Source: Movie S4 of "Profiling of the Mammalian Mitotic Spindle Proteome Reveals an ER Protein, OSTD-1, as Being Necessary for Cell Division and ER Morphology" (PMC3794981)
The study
The authors took proteins found in the mitotic spindles of hamster (CHO) cells, identified their C. elegans counterparts and used feeding RNAi to test which are needed in the early embryo. One of them, OSTD-1, an endoplasmic reticulum membrane protein, was then examined by live imaging.

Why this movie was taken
It is the control for the movies of ostd-1 RNAi embryos in the same strain (TY3558); the exact control treatment is not stated. The embryo expresses TBB-2-GFP (tubulin, labels microtubules) and GFP-HIS-11 (histone, labels chromosomes). Both tags are GFP, so both appear in one grey channel and must be told apart by shape. Single panel, spinning disk confocal, embryo dissected into Shelton's Growth Media and mounted on an agar pad. Images were taken every 10 s; 94 frames would be about 15.5 min if none were dropped. No clock or scale bar is visible in the supplied frames.

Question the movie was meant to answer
In a control embryo, how do the microtubules and chromosomes change over time, and where and at what angle do they lie in the cell?

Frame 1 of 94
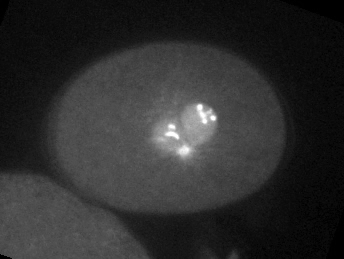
This is a one-cell C. elegans embryo, in which the egg and sperm genomes still sit in separate pronuclei and must be brought together on a single spindle. In wild-type zygotes, the sperm supplies the centrioles, and the two centrosomes they build nucleate microtubules that draw the pronuclei together. Dynein-dependent pulling then centres the pair and rotates the centrosomes onto the long axis. After envelope breakdown, stronger posterior pulling displaces the spindle, giving a larger AB and a smaller P1 cell. This control sets the normal timing, position and angle against which loss of OSTD-1 can be judged.

Here the pronuclei have already met near the cell centre and the embryo is in late prophase. GFP-HIS-11 marks compact, well-separated chromosome bodies inside each pronucleus, so condensation is advanced. The nucleoplasm is brighter than the cytoplasm, probably from unincorporated histone, and has a clear edge, especially in the rounder pronucleus, which suggests its envelope still holds. TBB-2-GFP concentrates at one centrosome in the groove between the pronuclei, with a faint aster around it. Its partner is probably out of focus on the opposite side, where weak fibres radiate, which would put the centrosome axis across the embryo, before rotation. Which end is posterior cannot yet be told.

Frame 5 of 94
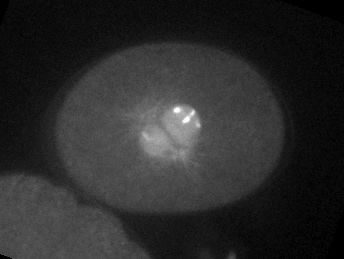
Microtubule forces are now centring the pronuclear pair and have probably begun to rotate it. Over about 40 s both pronuclei shift together along the embryo by roughly 7% of its length, bringing them close to the cell middle. In wild-type zygotes the pair centres from the posterior toward the anterior, so the end it moves toward is probably anterior.

The groove between the pronuclei tilts while the lower centrosome moves little, and the opposite aster becomes clearer toward the presumed anterior. The implied centrosome axis has turned from steeply crosswise to oblique, supporting the earlier placement of the second centrosome, although its core remains unresolved. Dynein pulling on the astral microtubules probably drives both movements.

Both pronuclei keep sharp borders and bright nucleoplasm, so their envelopes probably remain largely intact. The smaller pronucleus's chromosomes nearly vanish and then partly reappear, as expected if they leave the focal plane rather than decondense.

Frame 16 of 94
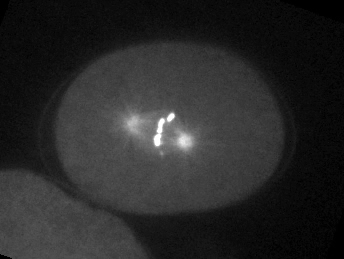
The zygote has passed through envelope breakdown and built a bipolar spindle, bringing both parental chromosome sets to nearly one plate in about 110 s. GFP-HIS-11 in the nucleoplasm falls first, and the boundary between the pronuclei fades, as expected once leaky envelopes release free histone. Chromosomes then stay scattered briefly before gathering rapidly during the last 40 s or so. Microtubules probably capture their holocentric kinetochores and move them to the midzone. One chromosome at the plate's edge is not yet fully aligned, so this is late prometaphase or early metaphase.

Both centrosomes now resolve, confirming the inferred partner. Their TBB-2-GFP rises and falls rather than climbing steadily, so focus probably dominates and mitotic maturation cannot be read from brightness here. Their axis turns from about 45° to 20° off the long axis, so rotation continues during spindle assembly, probably through dynein pulling. Pole spacing barely changes, and the spindle lies slightly toward the presumed anterior, with no posterior displacement yet.

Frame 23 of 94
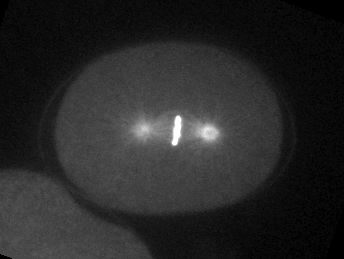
The zygote has completed chromosome alignment and is now in metaphase, with its spindle turned onto the long axis and shifting along it. The outlying chromosome joins the others within about 10 s, and GFP-HIS-11 then narrows into a straight plate, nearly perpendicular to the spindle, as expected when kinetochore forces from the two poles balance.

The spindle stays near 15–20° for about 30 s, then aligns mostly over the next 20 s, ending within about 3° of the long axis. It also moves away from the presumed anterior by roughly 7% of cell length, with its midpoint now just past the cell centre. Cortical dynein pulling on astral microtubules probably drives this, and the direction modestly supports the assigned polarity. Pole spacing grows by about 20% without chromatid separation, so this is not anaphase, though changing spindle tilt could contribute. TBB-2-GFP forms a shell around a dimmer core at the presumed posterior centrosome, consistent with microtubules growing from mature pericentriolar material.

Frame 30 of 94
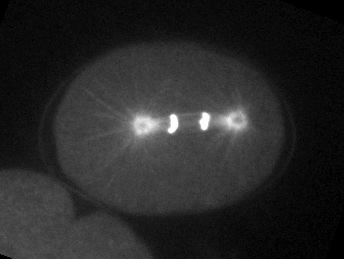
The zygote has entered anaphase, and cortical forces are pulling its spindle toward the presumed posterior. GFP-HIS-11 remains in one plate for about 20 s, then splits into two parallel sets within the next 10 s. They separate fastest at first, as expected after cohesin cleavage.

Pole spacing grows by almost 40%, while each chromosome-to-pole distance shortens only slightly, so spindle elongation (anaphase B) does most of the work. The posterior pole moves outward by about 12% of cell length while the anterior pole ends near its starting place. This leaves the spindle midpoint near 60% of cell length and strongly supports the assigned polarity. In wild-type zygotes, more active GPR-1/2–LIN-5–dynein pulling at the posterior cortex causes this asymmetry.

The axis tilts by about 7° and returns to about 3°, perhaps mild rocking. TBB-2-GFP marks long anterior astral microtubules and sparse fibres between the chromosome sets, probably the forming central spindle. No cleavage furrow is visible yet.

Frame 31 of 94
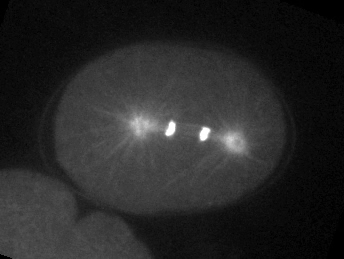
The anaphase spindle is now rocking, with its posterior pole swinging sideways across the cell. In about 10 s that pole moves by roughly 10% of cell length while the anterior pole stays almost still, turning the axis by about 13° to lie near 10° on the other side of the long axis. Both chromosome sets tilt with it, so the spindle turns largely as one unit. This strengthens the earlier suggestion of rocking, though a single swing does not yet show repeated oscillation.

In wild-type zygotes, opposing cortical dynein pullers compete for astral microtubules, and stronger posterior pulling makes that pole swing more. TBB-2-GFP marks fibres reaching from the posterior aster toward the cortex on the side it approaches, which fits this model without showing which ones pull.

Pole spacing hardly changes and posterior displacement pauses, yet the chromosome sets part by about another 10%. The centrosomal shells look more diffuse, perhaps from motion or focus rather than disassembly. No furrow is visible.

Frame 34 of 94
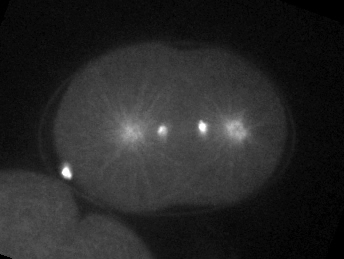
The zygote now begins cytokinesis as its rocking spindle settles in late anaphase. The spindle swings back across the long axis by about 13° in roughly 10 s, then makes smaller swings and ends within about 2° of that axis. This supports damped rocking, as expected if cortical pullers lose their advantage and the two sides come into balance, although one image every 10 s is too coarse to count the swings.

Pole spacing grows by nearly 10%, now mainly because the anterior pole moves outward while the posterior pole holds its position, and the chromosome sets part by another 20% or so. Shallow cortical indentations appear on both flanks, facing the spindle midpoint at about 55–57% of cell length. The astral and central-spindle signals probably direct RhoA and actomyosin there, favouring a larger AB cell.

A compact GFP-HIS-11 body, probably a polar body, comes into view beside the presumed anterior, further supporting the polarity. The accompanying focus change probably explains the dimmer chromosomes, so their smaller outlines need not mean greater compaction.

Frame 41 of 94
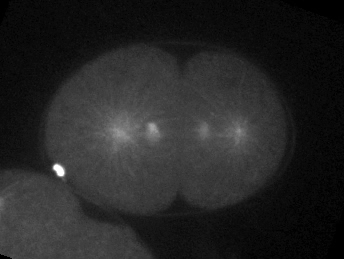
The zygote is now driving its cleavage furrow inward while the spindle enters telophase. The furrow closes unevenly: one flank dents first, cutting in by about 20% of cell width within 40 s while the other has gone in only about 9%. The leading cleft then looks shallower as its walls press together, and the lagging one deepens to match. The open bridge is about 70% of cell width, but closed membranes may hide further ingression. In wild-type zygotes one edge of the ring also leads, because anillin helps make myosin II accumulation uneven (PMC12013513). Both clefts lie near 56% of cell length, level with the spindle midpoint, so AB will be larger than P1.

Rocking has ended, with the spindle within about 2° of the long axis. Pole spacing grows by another 13% or so and chromosome separation by about 25%, without chromosomes nearing their poles, so anaphase B continues. The anterior pole does most of the moving, partly because that end of the cell bulges toward the eggshell.

In the last 30–40 s GFP-HIS-11 dims and broadens, probably through decondensation, while the posterior TBB-2-GFP shell becomes a small spot, consistent with pericentriolar material disassembling. A focus shift could contribute, as the polar body also changes outline.

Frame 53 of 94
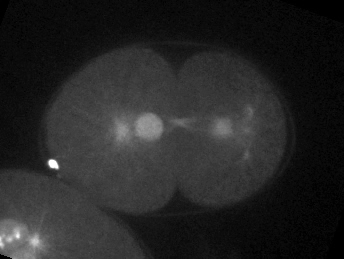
The zygote is leaving mitosis, rebuilding one nucleus in each future cell while the furrow gathers the central spindle into a probable midbody. GFP-HIS-11 changes from compact chromatin to smooth round nuclei, growing fastest in the first 60 s or so. This fits decondensation and nuclear import after envelope re-formation. The AB nucleus rounds up first and ends larger, although P1's is blurrier and may be partly out of focus.

TBB-2-GFP first marks loose midzone fibres, which converge over about 60–80 s into an X whose waist lies between the clefts. The clefts deepen little, so the furrow has probably closed further with its membranes pressed together; complete separation cannot be judged.

P1's centrosome flattens across the spindle axis, then breaks into separate foci, while AB's stays a single mass. Cortical pulling probably tears apart weakening pericentriolar material, with stronger pulling in P1; which foci contain centrioles is unclear. P1's nucleus moves posteriorly by about 8% of embryo length, closing on that centrosomal region.

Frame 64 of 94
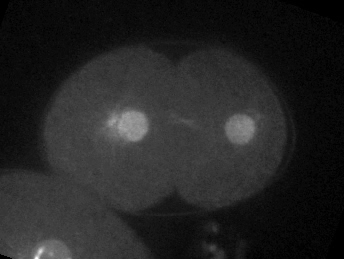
Both daughter cells are settling into interphase, each drawing its nucleus toward its centrosomal region as the mitotic microtubule arrays shrink. Over about 110 s the nuclei move apart steadily, each by about 7% of embryo length. AB's nucleus closes the gap to its centrosome, and P1's reaches the area where its foci had been. Dynein on the nuclear envelope, probably linked through ZYG-12 and SUN-1, could reel them in.

P1's nucleus sharpens and ends nearly as large as AB's, so the earlier size difference was probably temporary or partly due to focus. AB's centrosome also breaks up: its TBB-2-GFP mass becomes mottled, then leaves one compact focus beside weaker material. In P1 the outlying foci fade, while one compact focus briefly touches the posterior face of the nucleus, probably a centrosome that has kept its core, before it too leaves view. This fits pericentriolar disassembly, milder in AB, although focus shifts; two daughter centrosomes cannot yet be identified in either cell.

The midzone X thins into a faint, tilted rod, as expected for a midbody losing microtubules. Both clefts become slightly shallower, by about 2% of cell width each, probably as AB and P1 press together rather than through furrow regression.

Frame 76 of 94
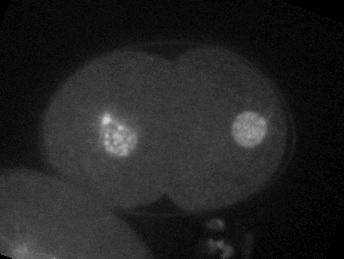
AB has now begun preparing for its second mitosis, ahead of P1. GFP-HIS-11 is still nearly smooth in AB for the first 40–60 s or so, then breaks into coarse grains and short bright bodies over the last minute, as expected for chromosome condensation in prophase. P1's chromatin stays finely textured, while its nucleus widens by about 15%, consistent with continuing import. In wild-type embryos, early divisions lack gap phases, and AB leads P1 because it gets more PLK-1 and CDC-25 while checkpoint activity slows P1 more; this movie shows only the head start.

TBB-2-GFP at AB's centrosome alternates between diffuse and compact, then ends as a bright focus against the nucleus, which is drawn out toward it. Focus contributes, but early centrosome maturation is plausible. The nucleus also shifts anteriorly and sideways, placing this centrosome on its anterolateral flank; AB's second centrosome is probably out of plane.

The midbody rod fades from view, probably as its microtubules disassemble or leave focus.

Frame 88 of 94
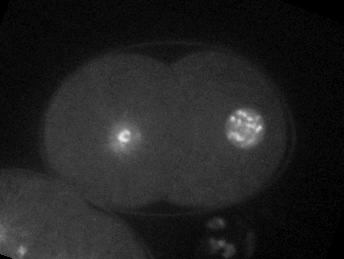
AB has entered its second mitosis and is gathering its chromosomes after envelope breakdown, while P1 is only now condensing its own. In AB, GFP-HIS-11 resolves into separate threads at the nuclear periphery within about 20 s. The nucleoplasm then dims and the nuclear outline is lost by about 60 s, as expected after envelope breakdown. A TBB-2-GFP focus appears on the opposite lateral flank as the first one fades, probably the missing partner. The two positions suggest an axis about 70° from the embryo's long axis, which fits wild-type AB, whose spindle is set transverse.

AB's chromosomes gather into a shrinking, irregular mass beside this second focus, which then blurs into a broad halo. The small, bright, broken ring left inside the halo is most simply bent chromosomes, because it can be followed back to chromatin that lay beside the still visible centrosome. A centrosomal shell seen end-on is less likely. Neither pole is resolved by then, so the spindle may be tilted or out of plane, and metaphase cannot be judged.

P1's chromatin coarsens into short rods, and its nucleus widens by about 10%. It now resembles AB roughly 100 s earlier, so AB's lead persists. The nucleus also drifts back toward AB by about 2% of embryo length. P1's centrosomes are not resolved, leaving its future spindle angle unknown.

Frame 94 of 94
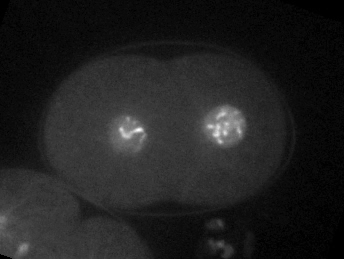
P1 is now moving its nucleus toward AB, probably to turn its centrosomes onto the embryo's long axis. After about 20 s of little movement, the nucleus travels anteriorly by roughly 8% of embryo length over the next 40 s. In wild-type P1, dynein pulling on microtubules from near the midbody site moves and rotates the nucleus–centrosome complex. A faint haze precedes the nucleus at the end and may be the leading aster, but rotation itself cannot be seen. P1's GFP-HIS-11 rods remain inside a sharp, bright nucleus, so it is still in prophase, about 120 s after AB's nuclear outline was lost.

In AB, the broken ring of GFP-HIS-11 opens into bright, bent bars inside a rounder halo, probably spindle tubulin. The bars change angle and join from one image to the next, through chromosome movement, a shift of focal plane, or both, so prometaphase is plausible. The zygote showed a straight plate about 90 s after its nucleoplasm finished dimming. AB is now about 140 s past that point without one, perhaps because its plate is seen obliquely. Alignment and anaphase along the line of sight cannot be judged.

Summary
Microtubules and dynein-dependent cortical pulling probably positioned and separated the chromosomes, linking spindle position to unequal cleavage. At 0 s the zygote held condensed chromosomes in two adjoining pronuclei, which centred by about 40 s. After envelope breakdown, the chromosomes had nearly aligned on a bipolar spindle by 150 s, and metaphase was clear at 220 s. Anaphase began around 250 s. Spindle elongation did most of the separating, while the posterior pole moved outward and then rocked. Furrows appeared by 330 s opposite the displaced spindle midpoint, predicting a larger anterior AB and smaller posterior P1; one flank then led the ingression.

Round nuclei had re-formed by 520 s as the midzone microtubules converged, and the daughters resembled interphase cells at 630 s. AB condensed its chromosomes by 750 s and lost its nuclear outline around 810 s. P1 condensed later and remained in prophase at 930 s, after its nucleus moved anteriorly. These times assume no dropped frames.

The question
The first division is answered clearly for this embryo, the second only partly. TBB-2-GFP marks small asters that become a bipolar spindle, long anaphase asters and then a shrinking midzone (frames 1, 16, 23, 34, 64). GFP-HIS-11 marks pronuclear chromosomes, one plate, two separating sets and round nuclei. The centrosome axis turns from crosswise to about 20° at frame 16 and 3° at frame 23. It rocks near frames 30–34, then settles within 2° of the long axis, with its midpoint near 57% of embryo length from the anterior. AB's two centrosomal foci, seen one after the other (frames 76–80), suggest an axis about 70° from the long axis. Its later spindle is not resolved: frames 88–94 show gathered, bent chromosomes in a microtubule halo, perhaps a plate seen obliquely. P1's spindle is not built. One focal plane and one embryo cannot give three-dimensional angles or normal variation.

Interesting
1. The spindle finished aligning only around metaphase, after staying near 15–20° for about 30 s. A temporary tilt is therefore not itself a defect. An ostd-1 RNAi embryo from the same study (Movie S5) held a steeper tilt, near 45°, with its plate already formed, yet turned to within about 5° by anaphase onset, so the size of the tilt may matter more than its presence. Late alignment is clear here, but its cause is uncertain; agar-pad compression may contribute. Filming many controls in 3D, mounted with and without compression, would test this.

2. P1's centrosome flattened and split into foci before AB's broke up more mildly (frames 41–64). In other work posterior flattening depends on microtubule pulling (PMC13643532), and GPR-1/2 depletion slows posterior but not anterior disassembly without stopping it (PMC5829501). The same cause is therefore likely but not shown here, and focus shifted. Labelling centrioles and SPD-5 with GPR-1/2 depleted would test it, provided the SPD-5 tag does not itself prevent flattening.

3. AB lost its nuclear outline about 120 s before filming ended, while P1 stayed in prophase. The lag is clear and fits known cell-cycle asymmetry, but its cause is not tested here. Longer 3D movies with PLK-1 partly reduced or ATL-1/CHK-1 depleted could separate the PLK-1 and checkpoint contributions.

